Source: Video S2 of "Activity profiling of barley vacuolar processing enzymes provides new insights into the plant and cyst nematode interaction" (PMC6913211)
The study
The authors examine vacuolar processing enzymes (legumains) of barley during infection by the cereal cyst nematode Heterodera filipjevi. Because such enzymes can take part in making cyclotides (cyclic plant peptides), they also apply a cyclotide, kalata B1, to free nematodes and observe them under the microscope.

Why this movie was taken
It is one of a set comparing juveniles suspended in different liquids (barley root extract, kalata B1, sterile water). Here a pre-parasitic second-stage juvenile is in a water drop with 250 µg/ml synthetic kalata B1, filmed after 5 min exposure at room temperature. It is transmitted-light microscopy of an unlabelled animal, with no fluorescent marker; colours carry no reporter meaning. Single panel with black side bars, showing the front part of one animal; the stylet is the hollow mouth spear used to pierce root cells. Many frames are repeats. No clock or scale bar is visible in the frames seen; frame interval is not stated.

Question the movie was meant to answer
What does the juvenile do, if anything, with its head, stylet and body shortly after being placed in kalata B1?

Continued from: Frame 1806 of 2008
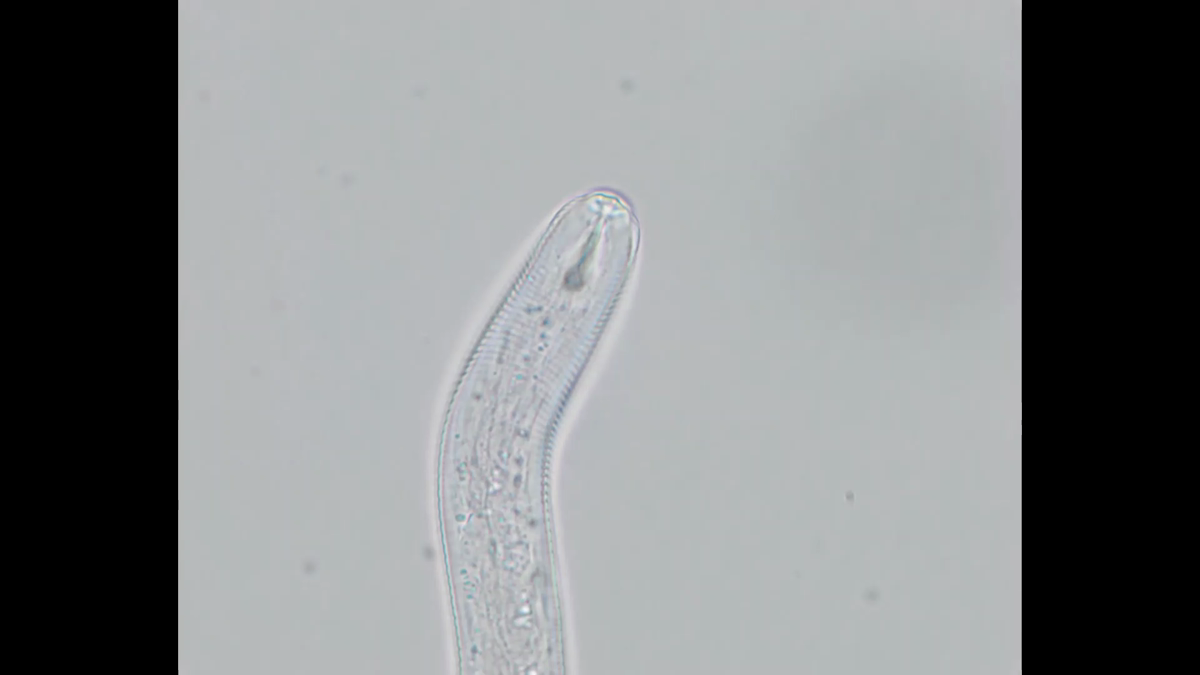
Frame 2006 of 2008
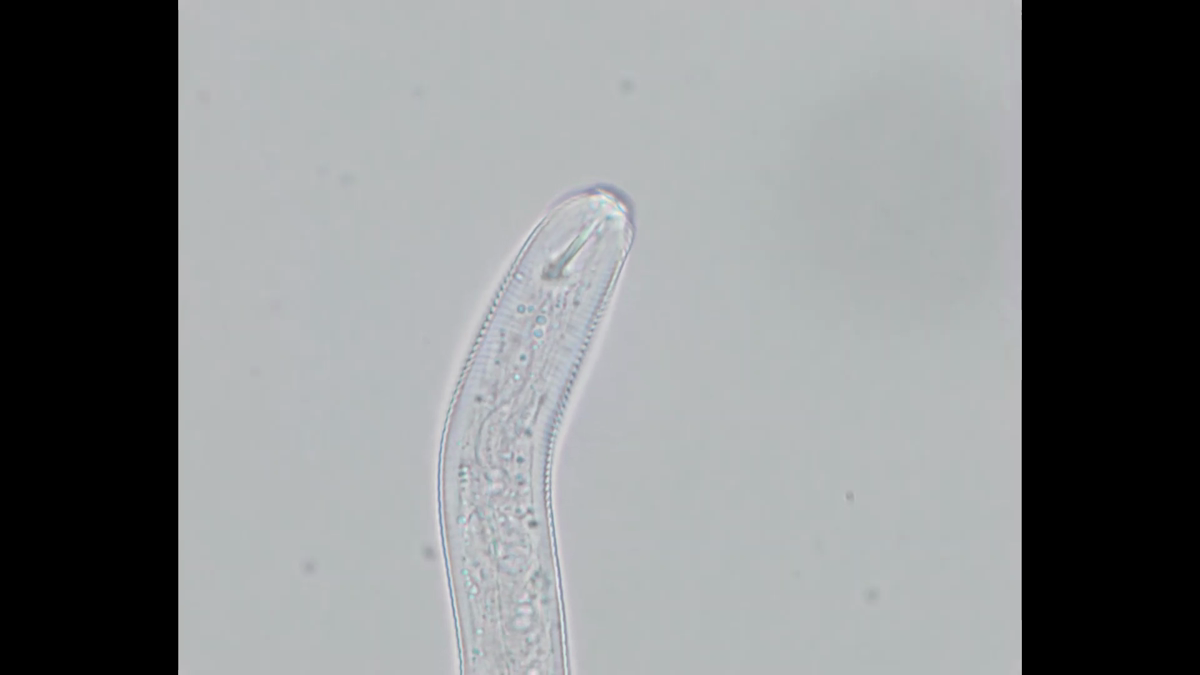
The juvenile completes another head sweep in kalata B1, so it is still reversing its bend at the end of the clip. The lift continues until the lips lie nearly a third of a body width toward the outer side. Late in this lift the trunk and neck shift sideways toward the inner side by up to a tenth of a body width, then swing back outward while the lips stay nearly in place. Only after this does the head curl, returning the lips almost to their starting place. The bend therefore appears at the neck first and then nearer the lips, as a small wave of body-wall muscle activity passing forward would produce, though slow recoil could contribute.

The stylet straightens by about 20 degrees, then swings back by roughly 30 to 35. The lips turn closely with it; the head outline turns somewhat less during the final curl, when slight roll, tilt or changed focus may add to the difference.

Three small stylet strokes occur during the lift. They are absent during the sideways shift and early curl, and another probably follows near the end. No tip emerges. Overall, the visible front end shows pauses, reversible bending, apparent forward slips and repeated incomplete thrusts, with no body-wall rupture or lasting paralysis. Whether kalata B1 altered this behaviour requires the water control.

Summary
The juvenile moves by playing body-wall muscle against pressurised fluid inside a ringed cuticle, while separate protractor muscles drive its stylet. Frame intervals are unknown, so times are frame numbers. The head unbent (1–256), the body slipped forward and paused (256–511), the head bent back (511–766), then deepened its curve, slipped again and went quiet (766–1021). Between 1033 and 1037 the recording breaks: posture, focus and background shading all change at once. After it the head alternated pauses with slow curls and lifts to 2006, ending with a sideways shift of trunk and neck just before the last curl.

Throughout, the stylet made small strokes, nearly forty in all. Knobs and shaft slid quickly toward the lips by about 3 to 8 per cent of the knob-to-framework distance and returned more slowly, often while the head was held still. The tip never visibly passed the lips, and I saw no rupture. The small specks are dirt in the optics, so the forward slips could include stage movement; head bending and stylet strokes are movements within the animal and are not affected.

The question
Largely answered for this animal. About five minutes into kalata B1, the juvenile bends its head slowly and reversibly, with long pauses, and makes repeated, incomplete stylet thrusts. Neither body-wall muscle nor protractors are fully paralysed.

The companion movies give a comparison, not a test. The juvenile in water sweeps its whole front end through wide arcs with little rest. Over the same number of frames about ten times more of the picture changes in water, whereas more than half of the kalata B1 record is nearly still. The juvenile in root extract repeatedly pushes its stylet tip out past the lips, which I never saw here. Reduced locomotion in kalata B1 is therefore plausible. But each condition shows one animal, frame timing may differ, and I did not trace small stylet strokes in the water movie, so the movies alone cannot say whether kalata B1 causes, shortens or leaves unchanged the strokes. The later movie of a juvenile bursting after 24 h shows damage well beyond anything seen at five minutes.

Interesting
1. The stylet keeps stroking while locomotion is weak. In the second part the strokes often come at fairly even spacing, about 35 to 45 frames apart, and they are absent during the sideways shift and early curl (about 1900–1975). Protractors may run on a rhythm partly separate from body bending, perhaps interrupted by it. I am confident of the strokes, less so of the interruption. In a root-knot nematode, root border cells trigger thrusting through a serotonin pathway [PMC13685373]; counting stroke rate and length in water, root extract and kalata B1 would show whether the peptide stimulates or weakens it.

2. After the break the body looks about 17 per cent narrower and the stylet shorter (1033 versus 1037), yet part of both differences disappears when focus changes near 2006. Focus and tilt are likelier than shrinkage, and similar droplet groups suggest the same individual. Confidence is moderate. Continuous calibrated imaging would settle it.

3. The head framework and stylet turn together to within a few degrees in most bends, while the neck behind the knobs turns less. The front end may act as a stiff piece on a flexible neck, which would keep the spear aimed with the lips. The final curl is a partial exception. Through-focus imaging with labelled muscle could show where the hinge lies.

